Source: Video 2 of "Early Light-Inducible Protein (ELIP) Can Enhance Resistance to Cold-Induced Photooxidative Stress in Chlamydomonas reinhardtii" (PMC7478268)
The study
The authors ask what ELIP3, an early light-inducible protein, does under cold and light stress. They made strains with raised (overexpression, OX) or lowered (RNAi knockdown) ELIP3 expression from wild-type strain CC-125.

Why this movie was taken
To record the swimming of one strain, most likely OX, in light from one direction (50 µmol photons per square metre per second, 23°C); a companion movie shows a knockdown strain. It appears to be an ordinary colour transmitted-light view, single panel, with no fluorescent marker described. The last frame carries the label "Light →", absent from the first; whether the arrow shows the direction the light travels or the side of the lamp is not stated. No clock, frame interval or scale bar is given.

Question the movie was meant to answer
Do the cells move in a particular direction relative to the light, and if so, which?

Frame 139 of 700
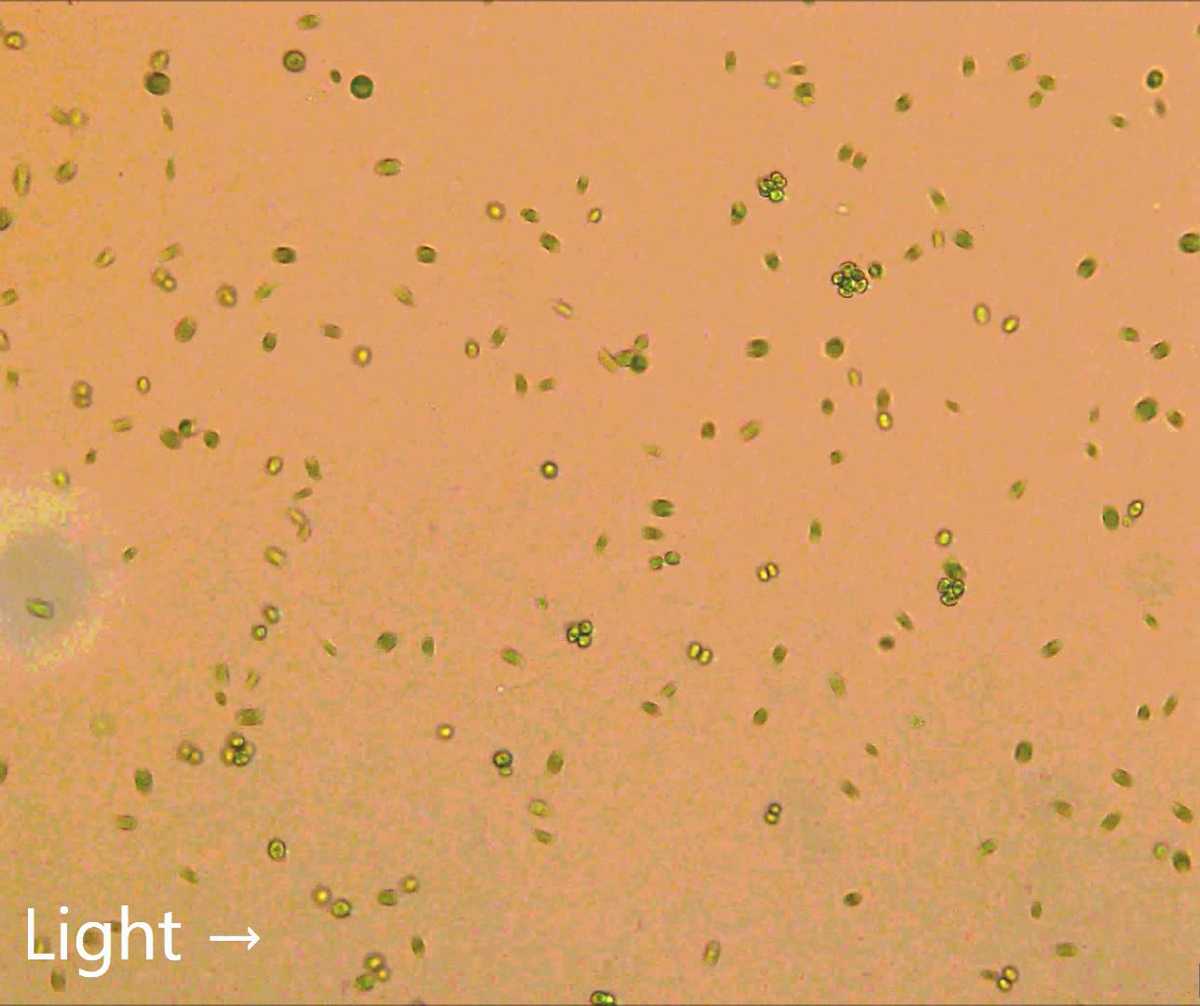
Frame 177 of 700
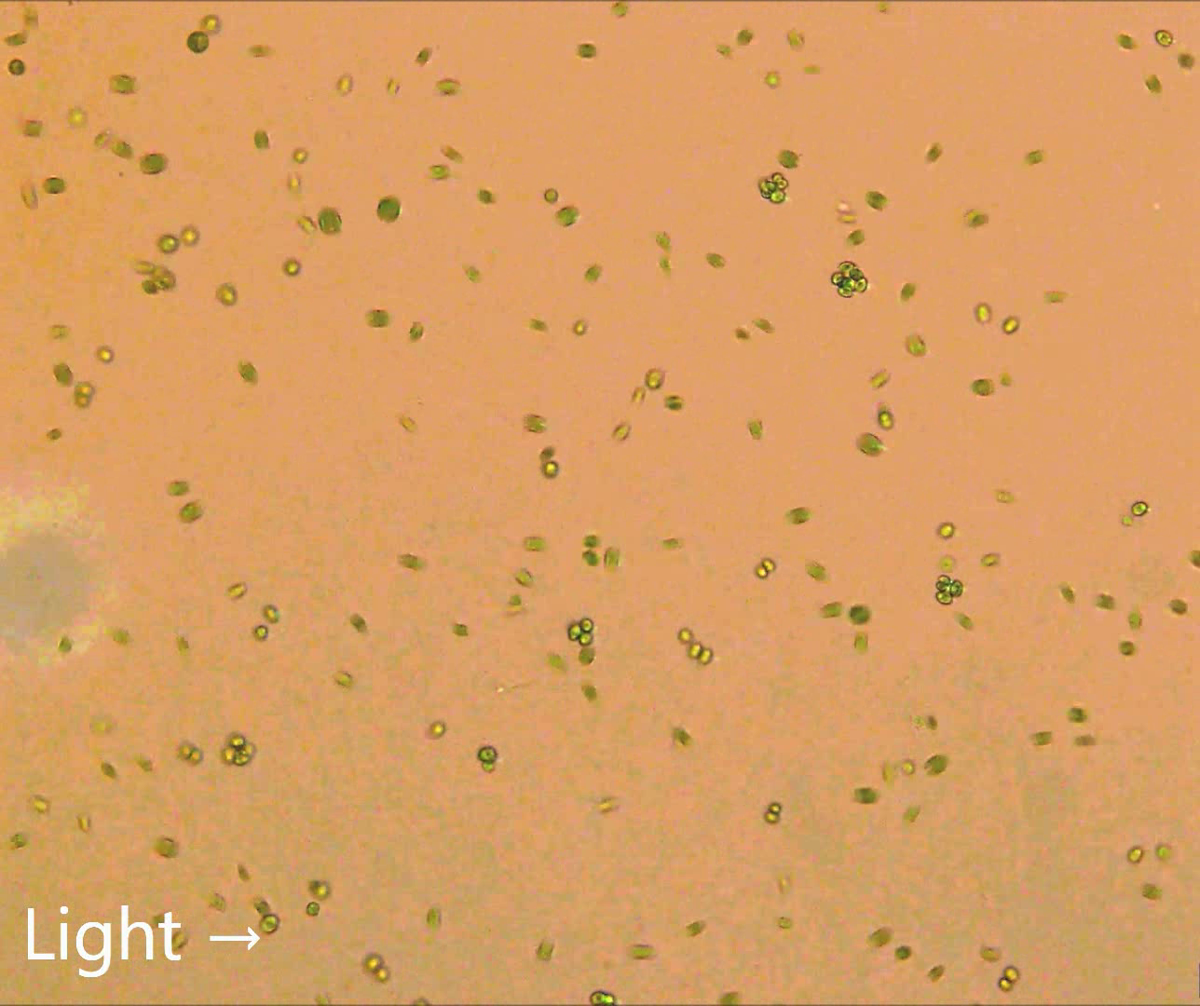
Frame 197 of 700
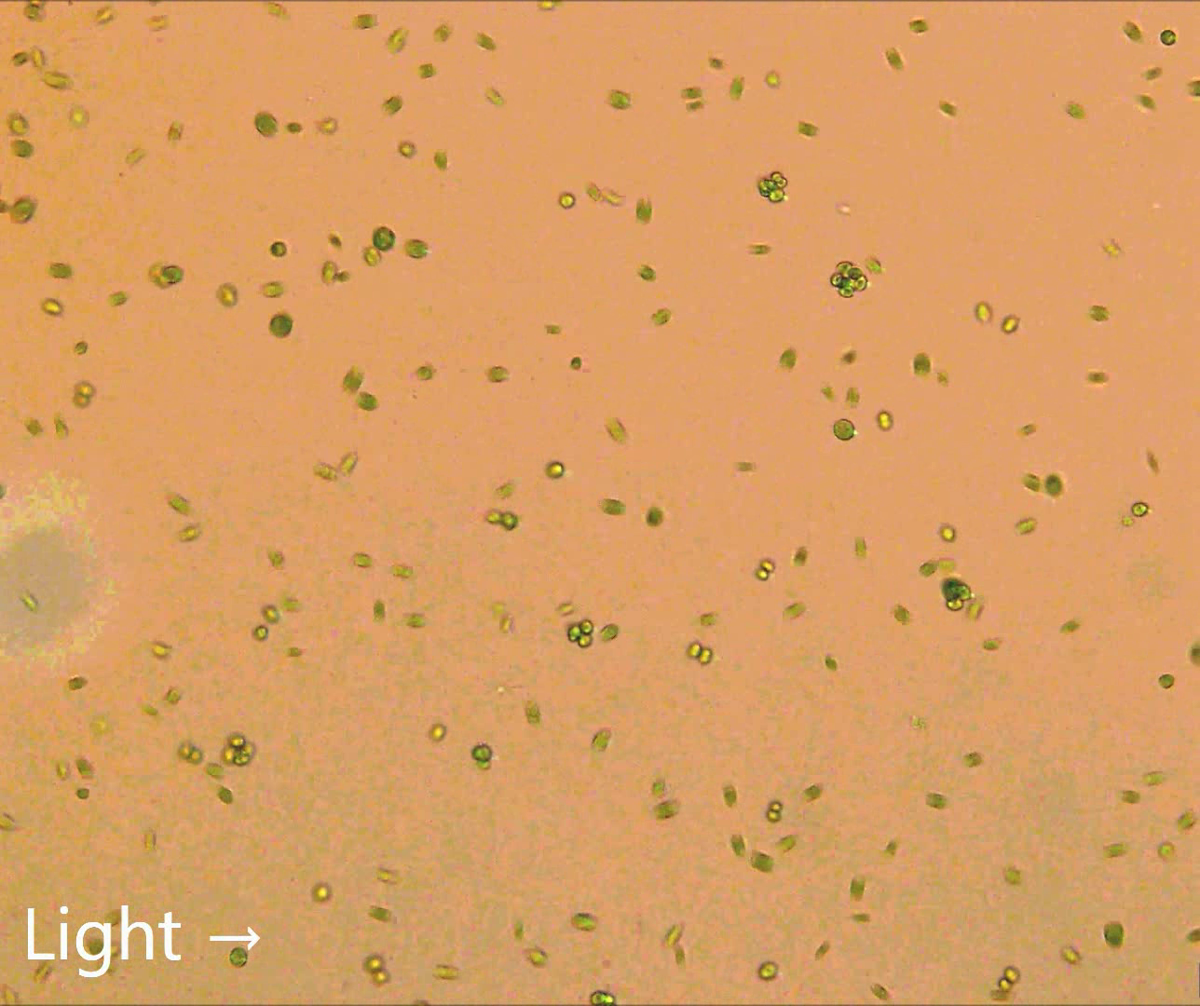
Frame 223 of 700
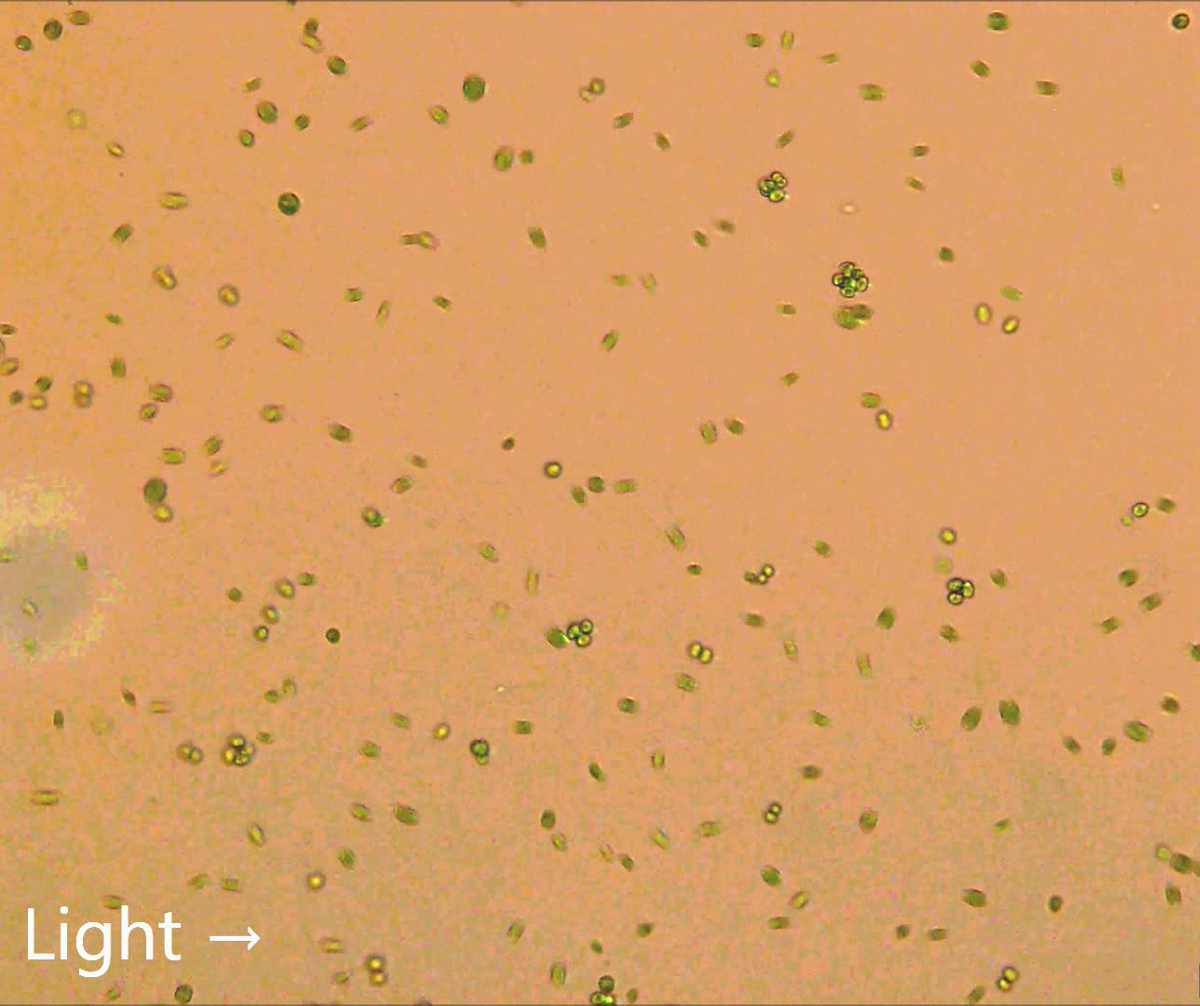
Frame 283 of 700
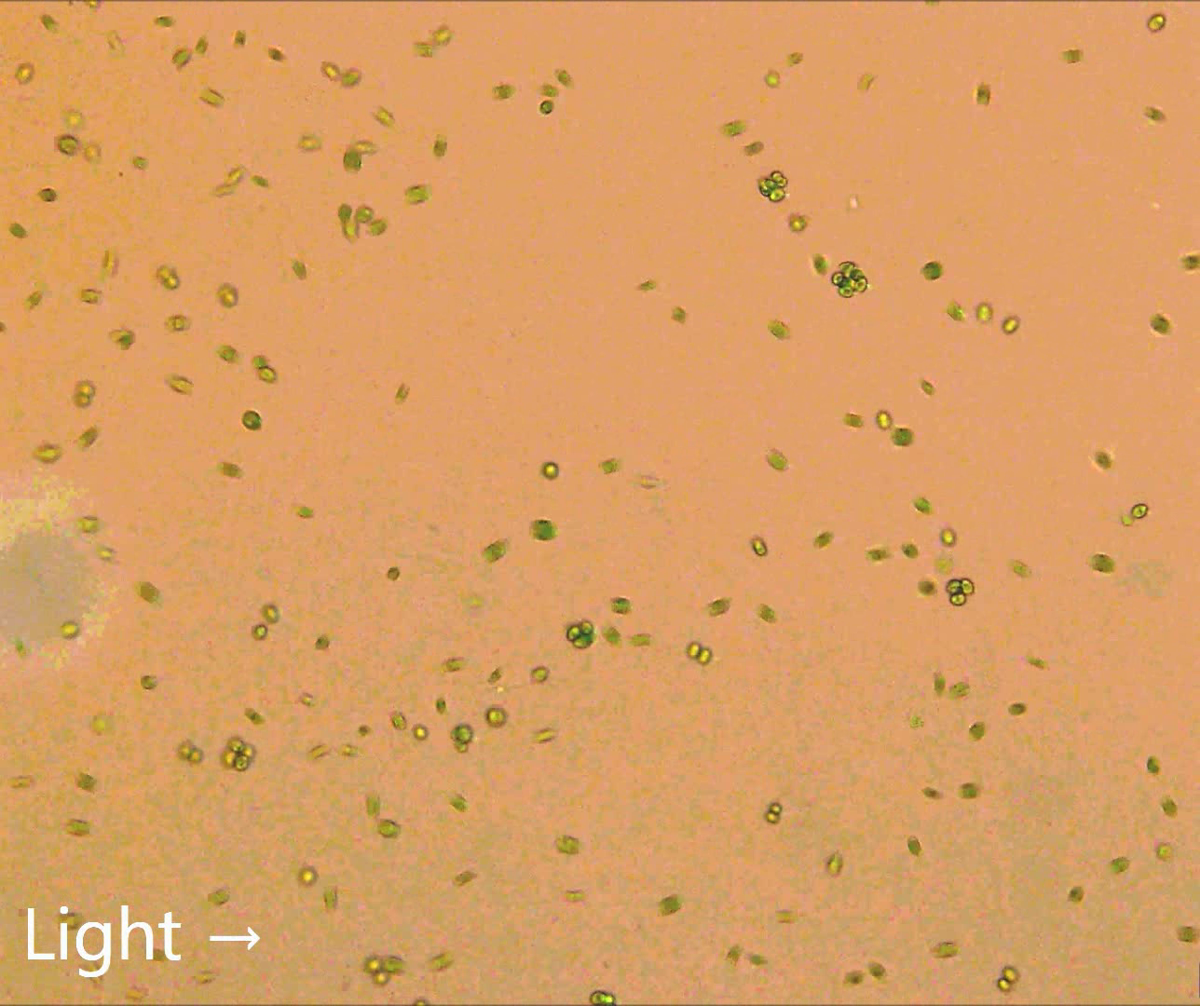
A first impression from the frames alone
Sustained heading opposite to the companion strain's, reached faster. Seen here: about two-thirds of segments stay within 45 degrees of the tailward direction from frame 177 to the end. The earlier comparison found the companion cells going headward under the same label after a slower turn. Known: reactive oxygen favours positive phototaxis and its scavengers negative (PMC8309459). Inference: if the arrow has one meaning in both files, the strains differ in sign and perhaps in response time. A thylakoid protein could affect sign through redox state, while a speed difference might reflect signal strength or flagellar response. Sign and speed may therefore be two separate traits.

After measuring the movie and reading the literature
Opposite light-steering in two ELIP3 strains, one quicker
When a side lamp came on, most swimming algae in one film turned to the left of the picture and most in the companion film turned, later, to the right; the paper already states the opposite directions, and the difference in turning time cannot be separated from slower swimming and visibly different lighting.

The tests that would decide this finding cannot be run on these files: there is no wild-type film, no second line and no lamp reversal, and the pixel test for lamp side came out empty in the companion. What follows concerns two films only.

Both halves of the observation are visible. Before the lamp, 119 of 290 main tracks go left; from 200 frames after onset, 510 of 579 do. In the companion, 84 of 175 go right before light and 439 of 471 late. Half of the turn takes 44 file frames in main [32-56] and 116 in the companion [60-136]. Not every cell complies: 69 and 32 late tracks go the other way, and alignment in main weakens towards the end.

The opposite direction is the authors' own statement: knockdown RNAi 92 negative, OX positive like wild type. In main, light brightens the right side of 19 of 20 resting objects, and the shift appears at onset. If this is the known lens effect, the lamp is at left and the cells approach it. That is inference. In the companion the glare sits elsewhere and background blue rises about six times more, so the lighting was unequal and the arrow alone carries the comparison.

Turning time is the part not found in the paper. Companion cells swim at about 0.55-0.6 of the speed near onset. Matching for speed leaves a lead of +0.15 to +0.31 for main at 30-90 frames across seven filter settings, of which only one clearly excludes zero. Against my reading that slowness and lighting explain it, the lead is positive in all seven, and at equal distance swum main still leads over 600-1200 px, though not earlier or later. Against a faster strain, the companion ends better aligned (matched -0.12 to -0.19). So a residual delay is possible, but strain, focus, lighting and culture state are confounded.

A real delay would resemble a known relation: phototaxis rate follows PSII yield in CC-125 mutants (PMC4745075). The parallel is weak, because at 23 degrees the knockdown's yield deficit is small and disappears by 9-12 h (Figure 8). Redox or ROS as cause, and sign and speed as separate traits, are untested here.

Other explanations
1. Lamp on different sides, or arrow used differently in the two files (15-20%). For: glare at left in main, upper right in companion; companion lamp side not found from pixels. Against: same printed arrow, authors' statement. A single round companion cell at frame 169 has a fleck on its right, as in main.
2. A real strain difference in steering time beyond swimming speed (about 25%, whatever its cause). For: lead at equal distance swum over 600-1200 px and positive sign in 7 of 7 settings. Against: only 1 of 7 settings clearly excludes zero at 30-90 frames and 1 of 7 at 90-160; 64-93 companion tracks in most settings, 33-42 in the strictest; unequal lighting.
3. Drift, flow or tracking noise (under 3%). Against: main clusters shift at most 2.6 px and headings are near-random before light with the same tracker. Remaining weakness: the 14.6 px companion patch.
4. Culture history, circadian time or adaptation setting the sign instead of genotype (not excluded, about 30%; can hold together with the others). For: sign in wild type varies with ROS (PMC8309459) and CC-125 has been assayed for negative phototaxis (PMC4745075).

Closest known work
Nearest: PMC7478268 (source, opened in passages). Same: opposite signs in these films. Left over: measured turning time only.
PMC4745075 (opened in passages): rate of negative phototaxis correlates with PSII yield in CC-125 mutants. Similar in kind to a slower, lower-yield knockdown; differs in using arrival times and random mutants, not ELIP3. Figure 8 weakens the parallel: at 23 degrees the yield deficit is small and gone by 9-12 h.
PMC8309459 (opened in passages): ROS favours positive, scavengers negative phototaxis; no ELIP passage returned.
PMC7616094 (opened in passages): reorientation time 0.96 +/-0.36 s in a model with experiments; no ELIP strains.
PMC7619489 (opened in passages): cell-body lensing, used for the lamp-side inference.
PMC5471259: search opening only.

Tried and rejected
Fleck detection for lamp side: rejected, thousands of false flecks before light. Late average-cell green offset: confounded by reorientation. Onset-locked green test: finds a side in main, none in companion. Phase-correlation drift check crashed, replaced by cluster patches. A check ran out of memory; a check returned nothing. Speed strata had too few fast companion tracks. My first claim that speed matching 'abolishes' the gap by 120-160 frames held in that one window (+0.02) but not at 90-160 frames (+0.10 to +0.28), so it is withdrawn.

